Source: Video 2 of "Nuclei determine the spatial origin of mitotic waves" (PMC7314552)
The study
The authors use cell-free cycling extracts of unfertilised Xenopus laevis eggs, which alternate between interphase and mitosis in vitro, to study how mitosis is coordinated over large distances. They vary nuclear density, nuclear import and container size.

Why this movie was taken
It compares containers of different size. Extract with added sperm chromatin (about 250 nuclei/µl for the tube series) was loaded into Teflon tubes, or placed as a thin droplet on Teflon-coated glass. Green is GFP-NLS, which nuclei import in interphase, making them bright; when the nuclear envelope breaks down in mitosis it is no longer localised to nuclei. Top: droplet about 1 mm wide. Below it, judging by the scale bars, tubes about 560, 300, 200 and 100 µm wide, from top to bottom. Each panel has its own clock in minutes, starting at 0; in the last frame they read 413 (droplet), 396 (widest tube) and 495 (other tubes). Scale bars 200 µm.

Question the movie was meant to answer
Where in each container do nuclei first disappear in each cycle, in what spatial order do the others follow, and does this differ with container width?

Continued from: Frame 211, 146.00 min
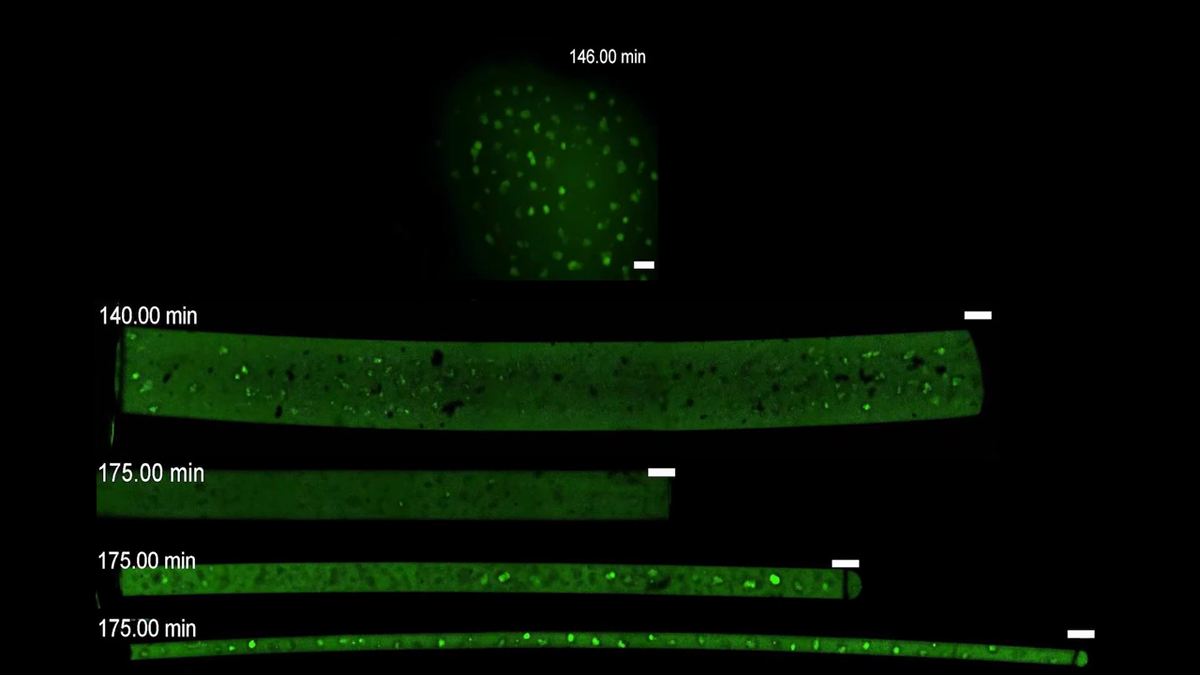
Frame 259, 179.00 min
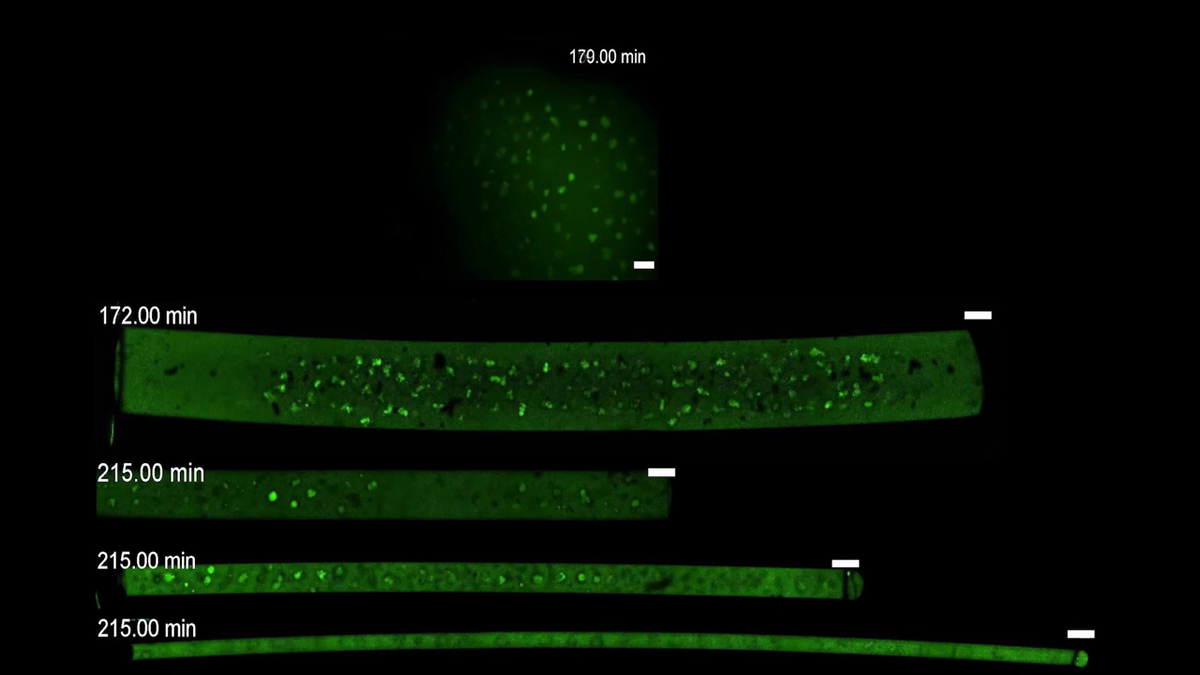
The widest tube repeats its end-driven wave. Nuclei at one end lose GFP-NLS by 152-156 minutes on its clock, while import is still building mid-tube; the opposite end follows between 164 and 172. The leading front moves at roughly 40 µm/min, and the repeat suggests that the ends remain pacemakers.

The 200 µm tube completes its one-way sequence. Breakdown reaches the late end, whose last bright nucleus goes between 205 and 215 minutes, while import follows from the early end past mid-tube, so cyclin destruction and Cdk1 inactivation probably keep the same order.

The 100 µm tube empties over about 30 minutes, again from separate sites: the old two go first, by 180-185 minutes, a third near one end by 190, and the last bright nuclei lie between them and at the end. The 300 µm tube resumes import, and its early mid-tube nucleus is gone by 205-210 minutes amid smoother cytoplasm, the first sign that mid-tube is leading once more.

Droplet nuclei break down centre-outward, with edge nuclei lost between 154 and 163 minutes, then re-form. This cycle lasts about 40 minutes, against roughly 65 at the wide tube's leading end.

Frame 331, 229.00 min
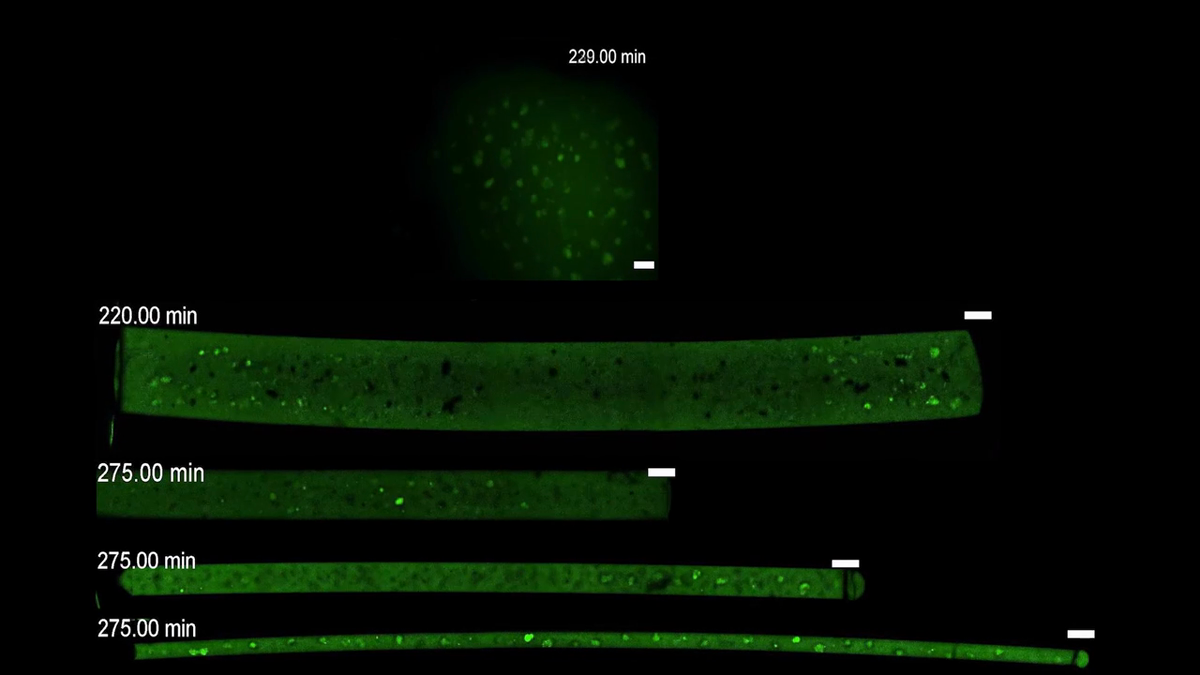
The widest tube completes another wave, with both ends and the interior focus as sources. Nuclei beside the debris break down by 188-192 minutes on its clock, isolating a group between that gap and the nearer front; the last nuclei, just off-centre, are gone by 216-220. All fronts move at roughly 40-45 µm/min, slower than before. Import restarts at both ends before the fronts meet.

The 200 µm tube launches another one-way wave: breakdown leaves the early end by 235 minutes and passes mid-tube by 275, at about 60–70 µm/min, consistent with Cdk1 relay. The 300 µm tube shows its mid-tube lead plainly: breakdown spreads both ways at about 45-50 µm/min, a front also enters from the side out of view, and all are gone by 240; mid-tube import resumes from 255. The 100 µm tube only builds import in a spaced row.

Droplet order is changing. At 200 minutes nuclei are lost both at an interior patch and around the rim, the last few lie between, and import returns first near the rim at 213. The cycle has lengthened to about 46-50 minutes, perhaps as energy or synthesis declines.

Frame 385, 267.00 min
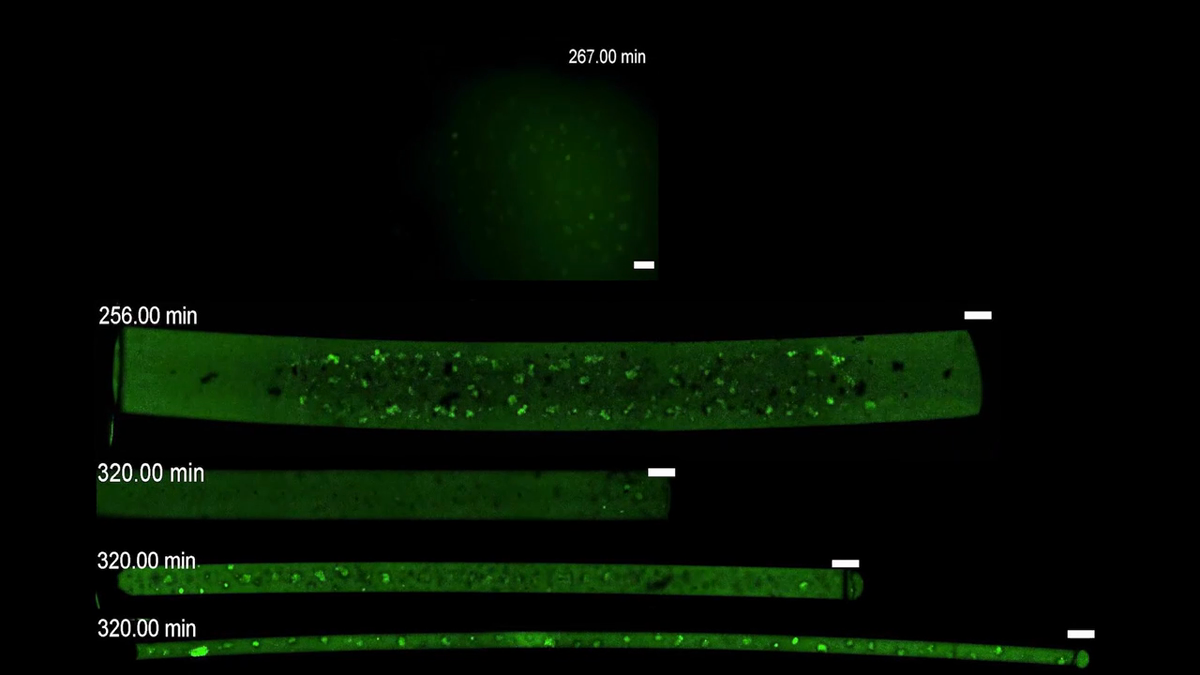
The widest tube launches its next mitotic wave, about 75 minutes after the last began, so the cycle is slowing. Import first spreads inward from both ends until nuclei fill the middle. One end then loses GFP-NLS by 228-232 minutes on its clock, and its front advances at roughly 40 µm/min; the opposite end follows between 244 and 256.

The droplet has reversed its early order: outer nuclei disappear first, a central group lasts at 246 minutes, and all but a couple near the rim are gone by 254. Its edge may now run ahead.

In the 300 µm tube, breakdown again starts mid-tube, by 285-290 minutes, and spreads both ways at about 40-45 µm/min. Its last nuclei at 320 minutes are those at the closed end, which the front has not quite reached, so the lead stays where it was. The 200 µm tube nearly completes its one-way wave as import follows from the early end. In the 100 µm tube, a bright mid-tube nucleus gives way to a local haze, consistent with GFP-NLS release at envelope breakdown, while most others still import.

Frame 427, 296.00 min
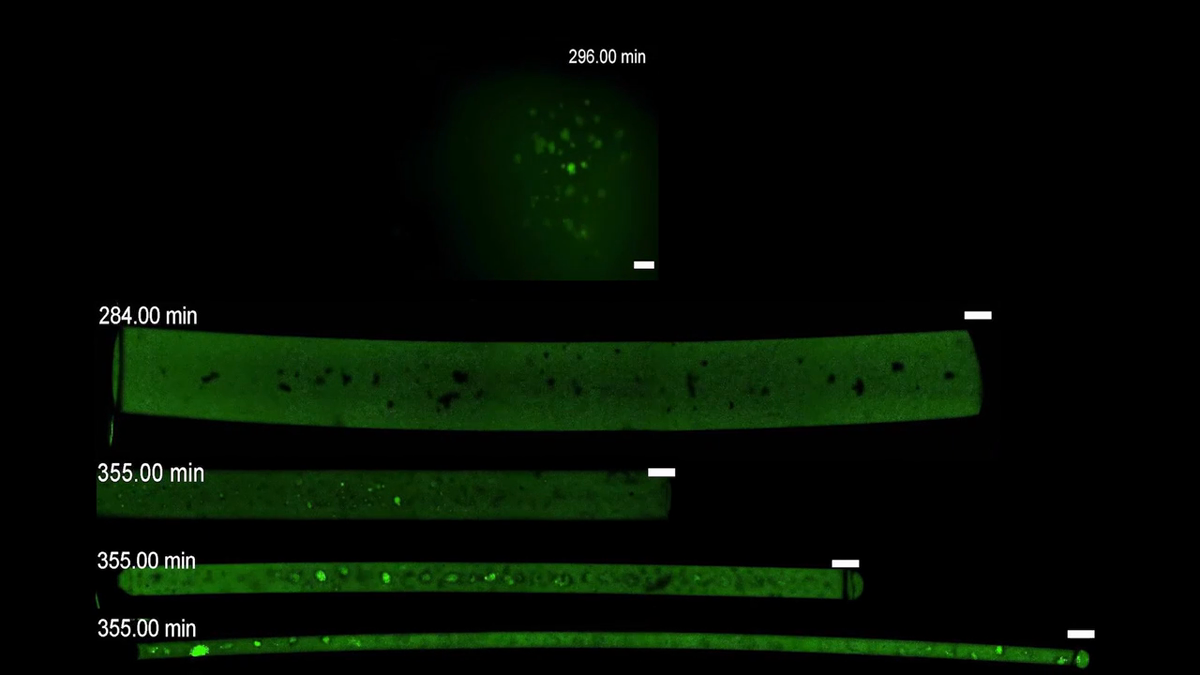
The widest tube finishes its mitotic wave but does not re-enter interphase. Both fronts move inward at roughly 40-50 µm/min until about 268 minutes on its clock. The remaining 2-3 mm of nuclei then dim together and are gone by 280, too fast for fronts at that pace, so mid-tube Cdk1 was probably near threshold already. Neither end re-imports by 284, although one emptied by 232; earlier cycles restarted before the fronts met. Mitotic exit or nuclear re-formation may be failing.

Droplet nuclei build import, then break down edge-first between 288 and 296 minutes, leaving a central group and supporting the reversed order.

The 100 µm tube breaks down from mid-tube outward at only about 30 µm/min, with a second site toward one end by 335 minutes; nuclei near both ends still import at 355. This is its most regular spread so far. The 200 µm tube launches another one-way wave from its early end, roughly 100 minutes after the last.

In the 300 µm tube, the mid-tube front reaches the closed end by 330 minutes, just as import resumes mid-tube, so the region that broke down first also leads back into interphase.

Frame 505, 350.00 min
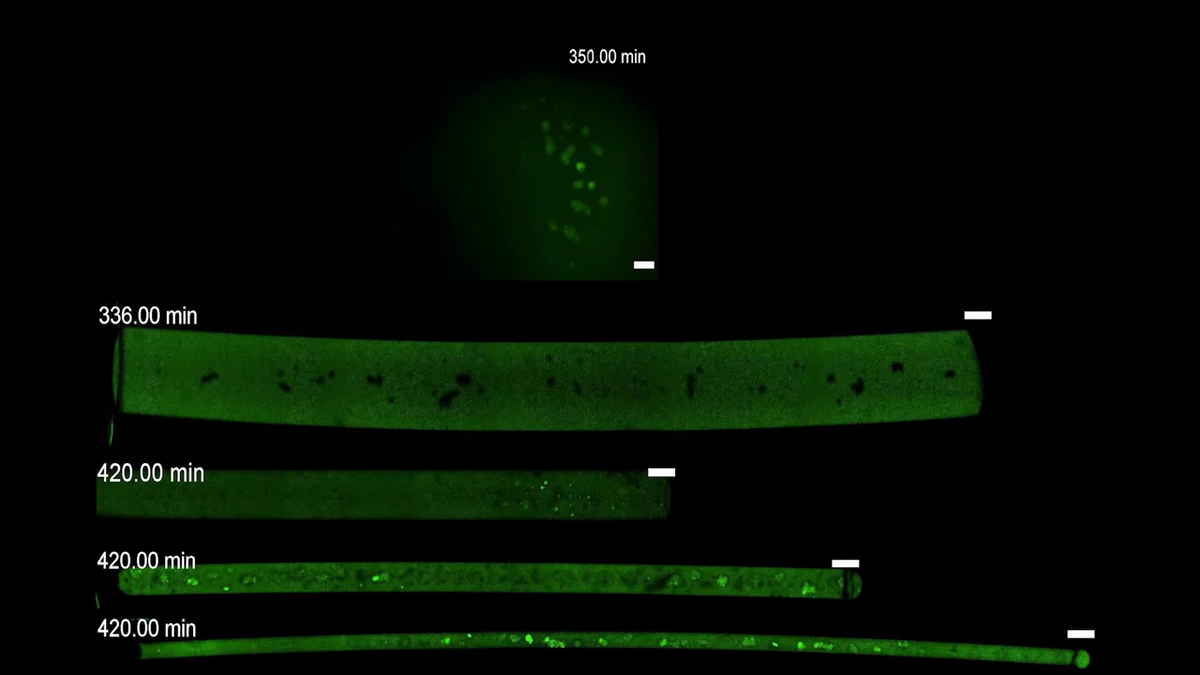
The widest tube has stopped cycling. No nucleus imports GFP-NLS through 336 minutes on its clock, over 100 minutes after one end emptied. The GFP-excluding territories that re-formed in earlier interphases do not gather either, so the fault is probably wider than import; failed mitotic exit and general extract failure cannot be separated.

The droplet still cycles. Nuclei near the rim resume import by 304-309 minutes, as the last central ones break down, and import then spreads inside; outer nuclei break down first again, leaving a central group at 350. It was in this state 54 minutes ago, confirming the edge lead.

The 300 µm tube breaks down from two sides: a front enters from the side out of view after 385 minutes, and the mid-tube focus opens by 400-405. They meet by about 420, while the mid-tube front runs on toward the closed end at only about 33 µm/min, leaving importing nuclei there.

The 200 µm tube's one-way wave continues, slower than before at roughly 40 µm/min, with import restarting behind. The 100 µm tube finishes its middle-outward breakdown: mid-tube import resumes by 375, while a bright cluster near one end bursts into haze only by 405-410.

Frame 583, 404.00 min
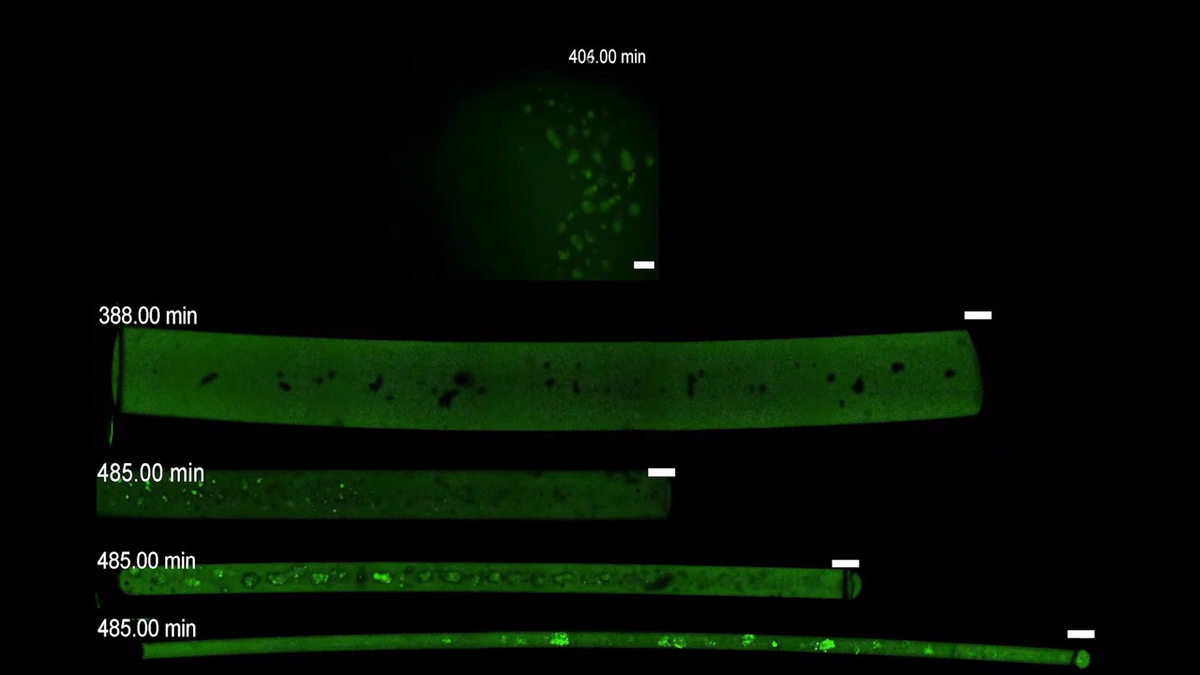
The containers that still cycle are slowing, but most keep their spatial order. In the droplet, the last central nuclei break down soon after 359 minutes, while small nuclei near the rim are already resuming import by 367. Import fills the interior, then nuclei nearest the visible rim disappear between 396 and 404, leaving the inner group. This recurs after about 54 minutes, so the edge keeps its lead.

In the 300 µm tube, the mid-tube front reaches the last closed-end nuclei by about 455 minutes. Import then enters from the opposite side and reaches about mid-tube by 485, so mitotic exit probably follows the front that came from there.

The 200 µm tube completes its wave at the late end by about 460 minutes. Most of its early-end nuclei have imported for over an hour without a new breakdown, suggesting prolonged interphase, perhaps from slower cyclin accumulation.

In the 100 µm tube the mid-tube nucleus again breaks down early, by 455 minutes, but large ragged clusters beside it keep their GFP-NLS, while nuclei at one end fade by 485. The other end, emptied by 405, has not resumed import. The widest tube remains arrested, without import.

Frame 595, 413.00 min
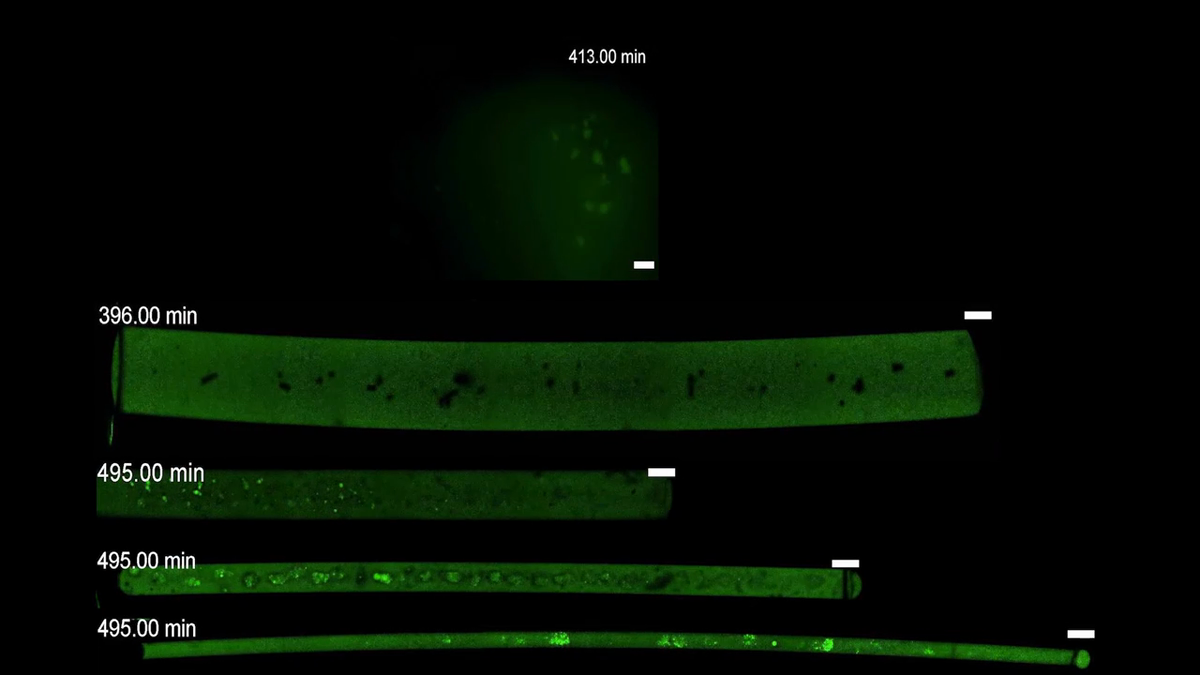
The droplet is completing another edge-first mitosis. The outer nuclei lost by 404 minutes are followed by the next ones in, and within 9 minutes roughly forty importing nuclei fall to about ten dim ones, all in the inner group. This fits Cdk1 activation spreading inward, though focus may contribute to the dimming.

In the 300 µm tube, import continues its slow advance, with faint small nuclei now appearing past mid-tube toward the closed end. The 200 µm tube's early-end nuclei still import without breaking down, so its interphase remains prolonged. The 100 µm tube's ragged clusters persist, one shrinking, without a front. The widest tube stays arrested.

Overall, waves ran from both ends in the widest tube, helped in two cycles by an interior focus; from a mid-tube focus in the 300 µm tube, later joined by a front from outside the view; from one end in the 200 µm tube; and from a few recurring interior sites in the 100 µm tube. The droplet switched from centre-first to edge-first. With one container per width, start sites follow no simple width rule here.

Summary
Steady cyclin synthesis activates Cdk1, which breaks down nuclear envelopes. APC/C then destroys cyclin, and nuclei rebuild and import GFP-NLS again. Because Cdk1 promotes its own activation and diffuses, early regions can trigger their neighbours, so timing differences become travelling waves.

Early breakdown in the narrower tubes was regional and uneven (first 30-50 minutes), but early sites tended to lead again. In the widest tube, waves ran inward from both ends from about 88 minutes on its clock, starting again near 152 and 230; an interior focus about a third of the way along joined the first two. Fronts slowed from roughly 60-100 to 40-45 µm/min; mitotic trigger waves in other extracts run at about 55-65 µm/min (PMC7755385). After 280 minutes no import returned. The 200 µm tube developed repeated one-way waves, clearest around 235-320 minutes. The 300 µm tube kept a mid-tube focus in every cycle, and the 100 µm tube broke down outward from a few recurring interior sites. The droplet broke down centre-first at about 75-79, 113 and 154 minutes, mixed at 200 and edge-first from about 246. Its cycle lengthened from under 40 to about 54 minutes. The tubes slowed more: from about 70 to over 150 minutes at the 200 µm tube's early end, and from about 55 to 115 minutes at the 300 µm tube's focus. The mechanism is known from other work; the reporter shows only import and its loss.

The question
The movie answers this partly. In the widest tube, nuclei disappear first near both ends and last just off-centre (120 and 212 minutes on its clock), apart from the interior gap at 100-104 and 192 minutes. In the 200 µm tube, loss runs from one end to the other (the 320-minute frame shows import following behind). In the 300 µm tube, loss starts mid-tube and reaches the closed end last (75, 140, 290 and 405 minutes); its other end is out of view, but later fronts also enter from there. In the 100 µm tube, nuclei near mid-tube and at a second interior site go first (85 and 320-335 minutes), and those near the ends are among the last. The droplet changes from centre-first to edge-first (last inner nuclei at 413 minutes).

Order therefore differs between containers, but not steadily with width. With one container per width, a differently shaped droplet and coarse sampling, width cannot be isolated as the cause.

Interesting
1. The widest tube stops cycling after its last nuclei dim together by 280 minutes, while the other containers continue. Neither import nor the GFP-excluding territories of interphase return, so its extract may be held in mitosis or have failed generally. The loss is clear, the cause unknown. A Cdk1 activity sensor with chromatin and membrane labels would separate these.

2. The droplet reverses its order and initially cycles faster than the widest tube (33-40 against about 65 minutes). In other extracts both nuclei and container edges can start waves (PMC7755385), so the balance between them may have shifted through gas exchange, surface effects or nuclear redistribution. I am moderately sure of the reversal, since drift and focus limit the view of the rim. Replicate droplets imaged whole, with controlled oxygen and nuclear density, would test this.

3. Late nuclei in the 200 and 100 µm tubes become ragged, multi-part clusters (495 minutes). Chromosomes may be segregating poorly, leaving lobed nuclei or micronuclei, or nuclei may be aggregating. The change in form is clear, the explanation a guess. Chromatin and tubulin imaging through successive mitoses, with and without a DNA replication inhibitor, would distinguish these.

